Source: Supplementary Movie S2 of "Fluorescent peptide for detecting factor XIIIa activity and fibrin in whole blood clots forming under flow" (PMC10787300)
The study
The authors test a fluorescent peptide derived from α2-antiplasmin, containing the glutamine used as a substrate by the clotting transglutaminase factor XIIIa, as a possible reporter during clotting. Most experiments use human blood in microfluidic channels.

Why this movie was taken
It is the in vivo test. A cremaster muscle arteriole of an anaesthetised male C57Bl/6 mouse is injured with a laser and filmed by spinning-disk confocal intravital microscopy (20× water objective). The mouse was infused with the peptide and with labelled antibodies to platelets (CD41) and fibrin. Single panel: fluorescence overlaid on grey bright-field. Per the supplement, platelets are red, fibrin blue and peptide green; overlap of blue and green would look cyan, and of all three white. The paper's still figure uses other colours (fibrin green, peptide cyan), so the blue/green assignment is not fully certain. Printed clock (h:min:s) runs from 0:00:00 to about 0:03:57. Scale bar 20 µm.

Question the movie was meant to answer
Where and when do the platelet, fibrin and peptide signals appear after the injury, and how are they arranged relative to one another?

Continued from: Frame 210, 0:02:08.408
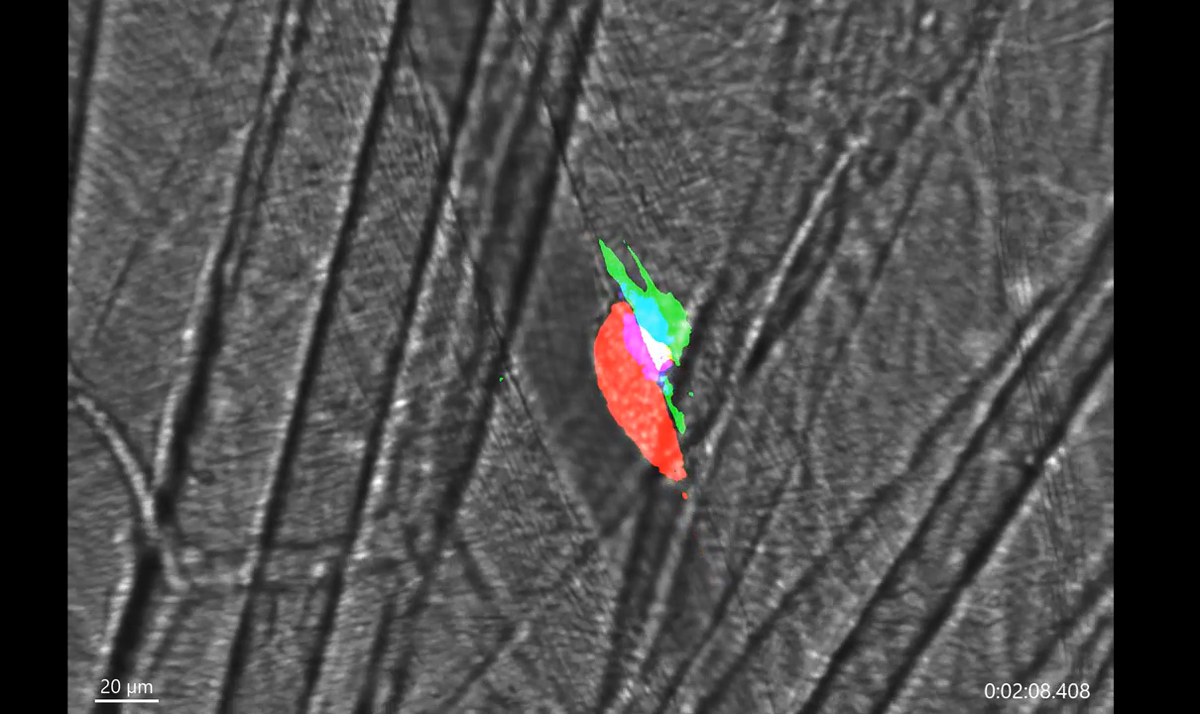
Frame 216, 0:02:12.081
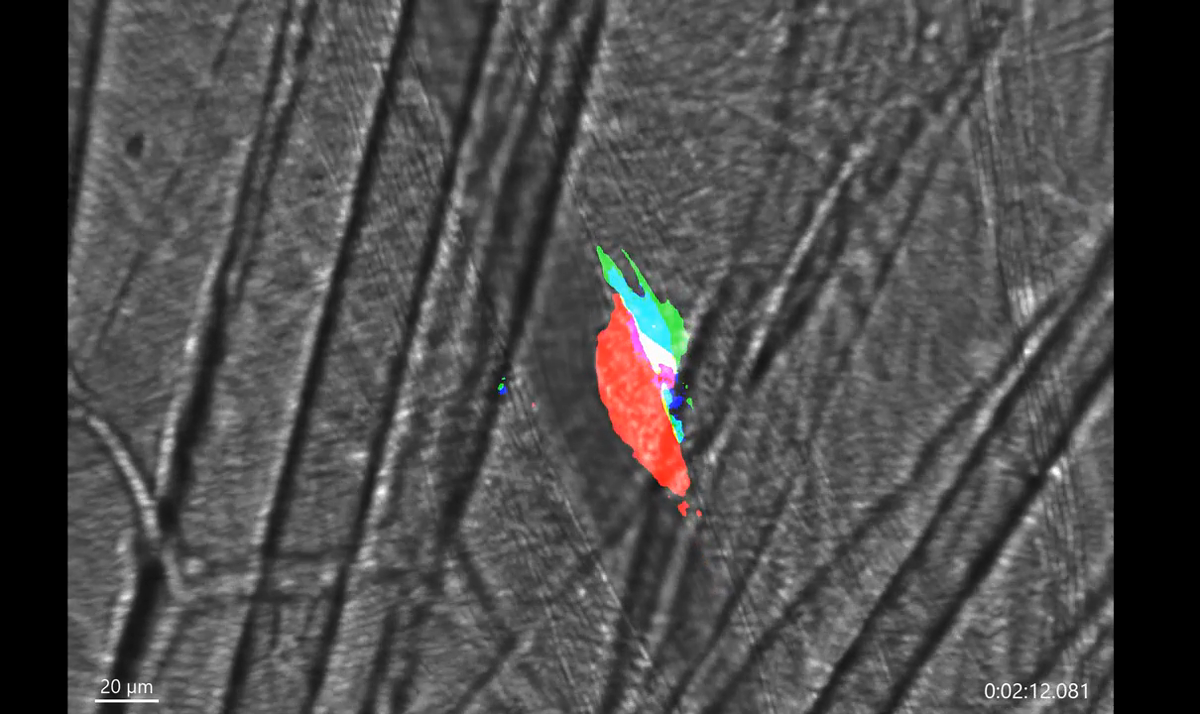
Fibrin is now detected along part of the peptide that had looked fibrin-free, which favours a common fibrin scaffold over wall matrix alone. After its dip at 128–130 s, fibrin area recovers in one step by 132 s, but with a changed layout: its overlap with peptide widens wallward, extends farther into the upper spindle and occupies most of the lower strand, with a small fibrin-only patch beside it. The fibrin-free peptide area shrinks by about a third. Peptide already sat at these sites, so XIIIa anchoring to sparse fibrin is plausible. However, the step comes with a focus shift, so it probably reveals existing fibrin rather than new polymerisation.

On the opposite vessel edge, peptide and fibrin specks, each seen there alone before, are now detected side by side with little overlap, and a small platelet speck lies nearby.

The strip of platelets sharing fibrin narrows in the same step, so focus or channel offset is the likelier cause. Platelets stay compact, with their upper end tapering along the fibrin and their lower tip reaching a few micrometres farther. Tip fragments vanish by 130 s and others appear by 132 s, consistent with continued minor shedding or capture.

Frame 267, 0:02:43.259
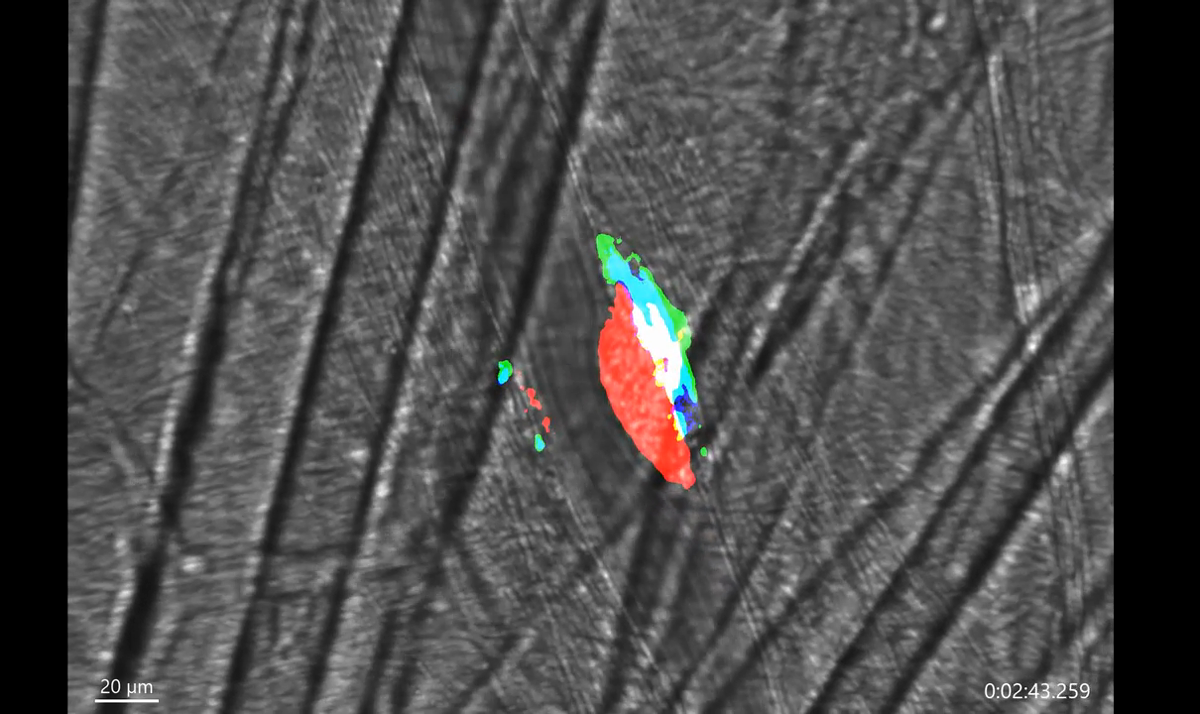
The peptide now penetrates the platelet–fibrin seam, and a second, smaller haemostatic response forms on the opposite vessel wall. In the main plug, three-way overlap roughly doubles in one step at about 139 s, then expands gradually until it fills most of the seam. XIIIa attaching peptide to fibrin among platelets would explain this. The step coincides with a slight focus change, but the wider overlap then persists for over 20 s. Fibrin itself also grows: its area rises by about a third and its overlap with platelets widens, so new fibrin as well as new peptide probably reaches the seam. A lower fibrin patch still lacks detectable peptide, while small platelet–peptide spots without fibrin appear; sub-threshold fibrin or XIIIa-related retention on activated platelets could explain these.

On the opposite wall, the peptide–fibrin speck enlarges to several micrometres, and a second forms about 25 µm away by about 139 s. Platelet patches settle between them and remain, suggesting adhesion to activated or damaged endothelium, possibly reached by the laser. In other laser-injury work, procoagulant lipid exposure spread to the opposite wall in about a third of injuries (PMC10231982).

The main platelet plug keeps its smooth outline and its tip fragments disappear by 141 s, indicating approximate balance between capture and loss.

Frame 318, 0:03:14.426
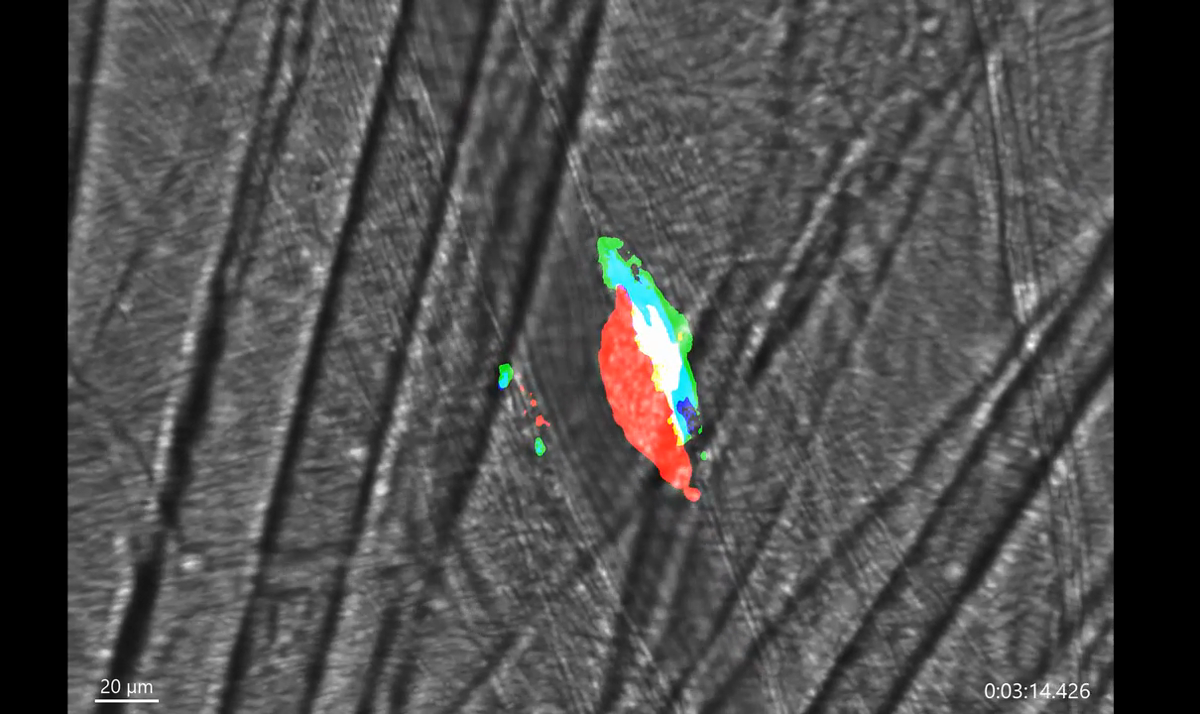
The clot has entered a near-steady phase in which its internal chemistry changes more than its size. Platelets keep the plug's extent and smooth lumen-facing edge, so capture and loss stay roughly balanced. At about 178 s a row of small platelet beads runs from the vessel edge beside the peptide-rich end to the plug's upstream shoulder, and it is gone by the next image, so platelets probably pass or touch there without staying. Specks lie farther along the vessel at about 169 and 174 s, and a small bead is attached at the tip by 194 s; slight downstream shedding would fit the specks.

The peptide completes its coverage of the platelet–fibrin seam, filling a small gap and making the lower arm more continuous, as expected if XIIIa keeps modifying fibrin among platelets. Total peptide area rises by about a tenth, while fibrin levels off from about 170 s. Most of the platelet mass still excludes peptide. A thin platelet–peptide fringe now borders the seam, but this edge has alternated with platelet–fibrin overlap, so channel offset could explain it. The lower fibrin patch still lacks detectable peptide, perhaps through poor access or little active XIIIa.

On the opposite wall, peptide–fibrin spots persist while platelets join into a strip near 178 s, then shrink to specks. Platelet adhesion there is unstable, although focus may contribute.

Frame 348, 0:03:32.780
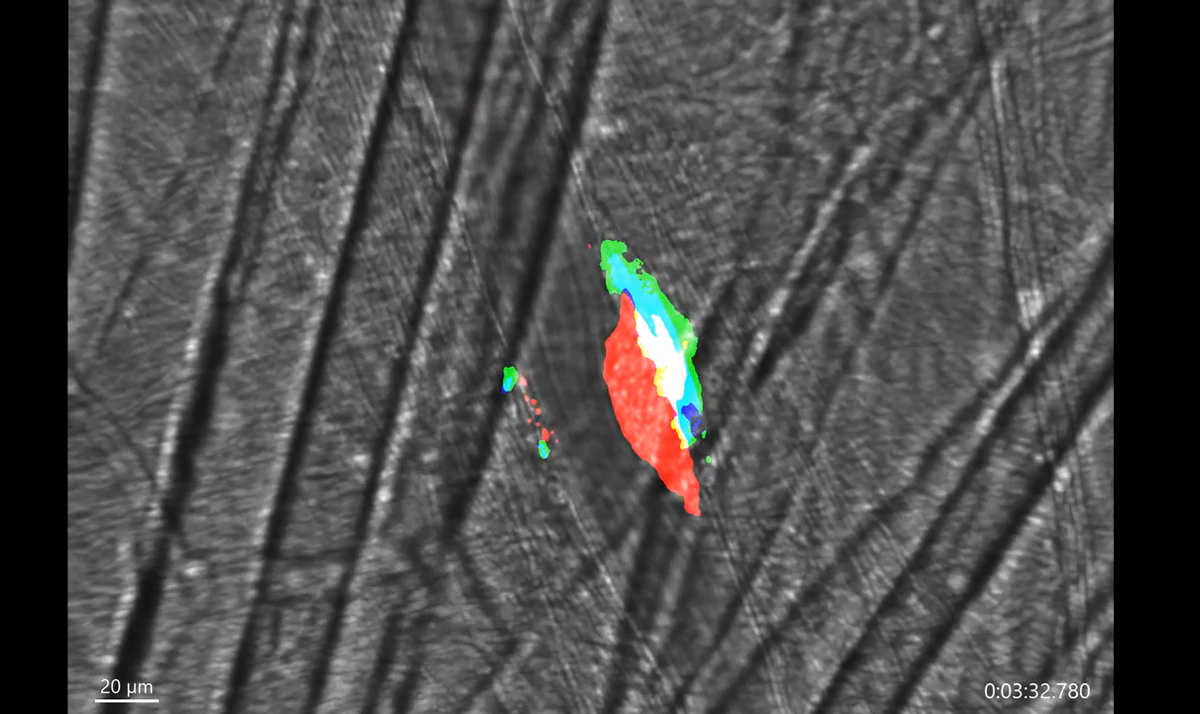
The clot holds its near-steady state: platelets, fibrin and peptide keep their wall-to-lumen order, with little net growth. Platelets stay mobile mainly at the downstream tip. The bead there is no longer distinct by about 196 s and no detached fragment is seen, so it may have been drawn into the plug. Between about 209 and 213 s the tip lengthens by roughly 5 µm, probably through flow stretching fibrin-free platelets or adding a few.

The peptide still occupies most detectable fibrin and largely spares the platelet mass, consistent with lasting XIIIa attachment, though stable trapping would look similar. The platelet–peptide fringe alternates again with platelet–fibrin overlap, favouring channel offset over binding to platelets. The lower fibrin patch remains largely peptide-free.

On the opposite wall, platelets re-form a broken strip between the lasting peptide spots, whose fibrin signal varies, then break into beads again. This suggests a weakly adhesive endothelial site, although focus may contribute.

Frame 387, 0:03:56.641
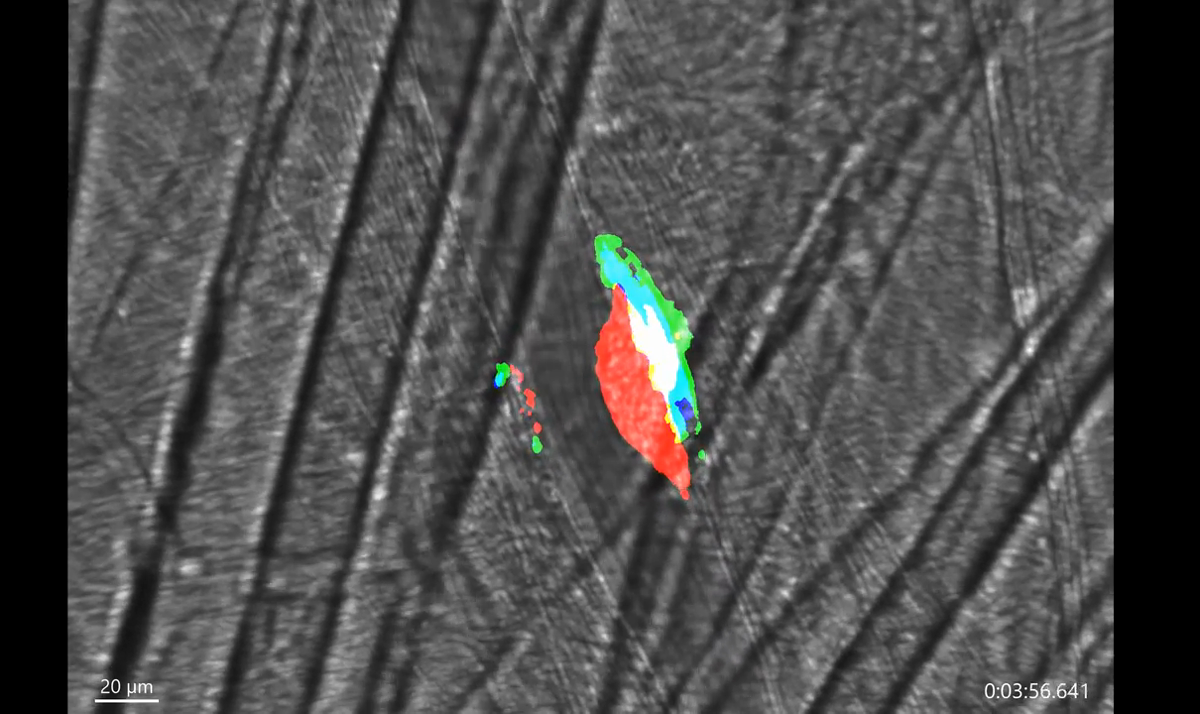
The clot ends in a dynamic steady state: its layers persist while loosely held platelets move at its margin. A small bead separates from the plug's downstream tip by about 218 s and stays within 3–4 µm of it until about 231 s, keeping pace with the plug instead of washing away. By 233 s the tip is a continuous taper again and ends a few micrometres shorter than at 213 s, so flow probably stretches weak platelet contacts that then recoil, perhaps still linked below detection. No bead is seen leaving.

Fibrin stays wallward, platelets lumenward, and the peptide fills most fibrin and the shared seam, with a rim beyond detectable fibrin that is slightly larger than before. Over the whole movie, platelets led, fibrin followed and peptide entered fibrin last, as XIIIa attachment would predict. Without an inhibitor or glutamine-lacking peptide here, trapping remains possible. The peptide-poor fibrin patch persists.

On the opposite wall, platelets stay beaded. Fibrin at the downstream spot flickers in and out while peptide remains, so fibrin there probably sits near threshold.

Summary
Haemostasis in this arteriole built a layered, non-occlusive plug. Flowing platelets were already captured at 0:00, lost large lobes abruptly at about 0:20 and 0:29, then grew steadily into the lumen, reaching their largest area at about 1:19. Fibrin became detectable by about 0:17 on the wall-side flank, probably because the damaged wall generates thrombin while flow dilutes it, and more than doubled in area between 0:31 and about 2:50. Peptide appeared as an isolated wall spot at about 0:24, entered fibrin from about 0:40, filled most platelet-free fibrin by 1:26 and penetrated the platelet–fibrin seam from 2:19.

In other work, thrombin makes fibrin and activates factor XIII, whose active form couples α2-antiplasmin to fibrin through its glutamine (PMC5518539); the peptide's delayed retention fits that sequence. Fibrin-free platelets stayed mobile: later tails at about 1:02 and 1:37 were lost by 1:06 and from 1:41, probably through shear. Small deposits also formed on the opposite wall. Platelet area was steady from about 2:20 and fibrin from about 2:50, while peptide still crept upward and the tip remodelled.

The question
The movie answers this partly. Location is clear: platelets lie lumenward and fibrin and peptide wallward, with a shared seam between (1:37, 2:43, 3:56). Under the supplement's assignment, platelets come first (0:00), then fibrin (by about 0:17), then peptide (isolated at 0:24, within fibrin from 0:40); 0:38 shows fibrin without peptide. Peptide follows fibrin far more than platelets, though imperfectly: it overlaps over half of detectable fibrin by 1:26 and about nine-tenths at the end.

If the two channels are swapped, peptide would precede fibrin in the main deposit and the delayed-incorporation argument fails. Detection also depends on thresholds and focus, and injury time is unknown. With no inhibitor or control peptide, XIIIa activity is supported but not proven; elsewhere an albumin fusion carrying α2-antiplasmin residues 13–42 was not retained in clots in vivo above plain albumin (PMC3258216).

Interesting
1. Peptide persists along the wall beyond detectable fibrin, from the 0:24 spot to the outer rim at 3:56. It may mark sparse fibrin, or matrix and damaged endothelium modified by XIIIa or tissue transglutaminase. Moderate confidence in the pattern, low in the cause; a swap would make this fibrin without peptide. Test with single-channel z-stacks, a glutamine-substituted peptide and mice lacking either enzyme.

2. One lower fibrin patch stays largely peptide-poor from 2:12 to 3:56, suggesting poor access, little XIIIa or occupied lysines; α2-antiplasmin incorporation into fibrin is known to be only partial (PMC5518539). Moderate confidence in its persistence, low in the cause. Test by imaging an inert tracer and XIII-A there, and comparing fibrin crosslinking.

3. The opposite wall gathers peptide–fibrin spots and unstable platelet beads (2:43, 3:56), after isolated peptide (1:01) and fibrin (1:26) specks. The laser may have activated endothelium across the lumen, or clot products may have reached it; in other work phosphatidylserine exposure spread to the opposite wall in about a third of laser injuries (PMC10231982). Moderate confidence that it is real, low in the mechanism. Test by varying laser depth and staining for phosphatidylserine, P-selectin, von Willebrand factor and tissue factor.

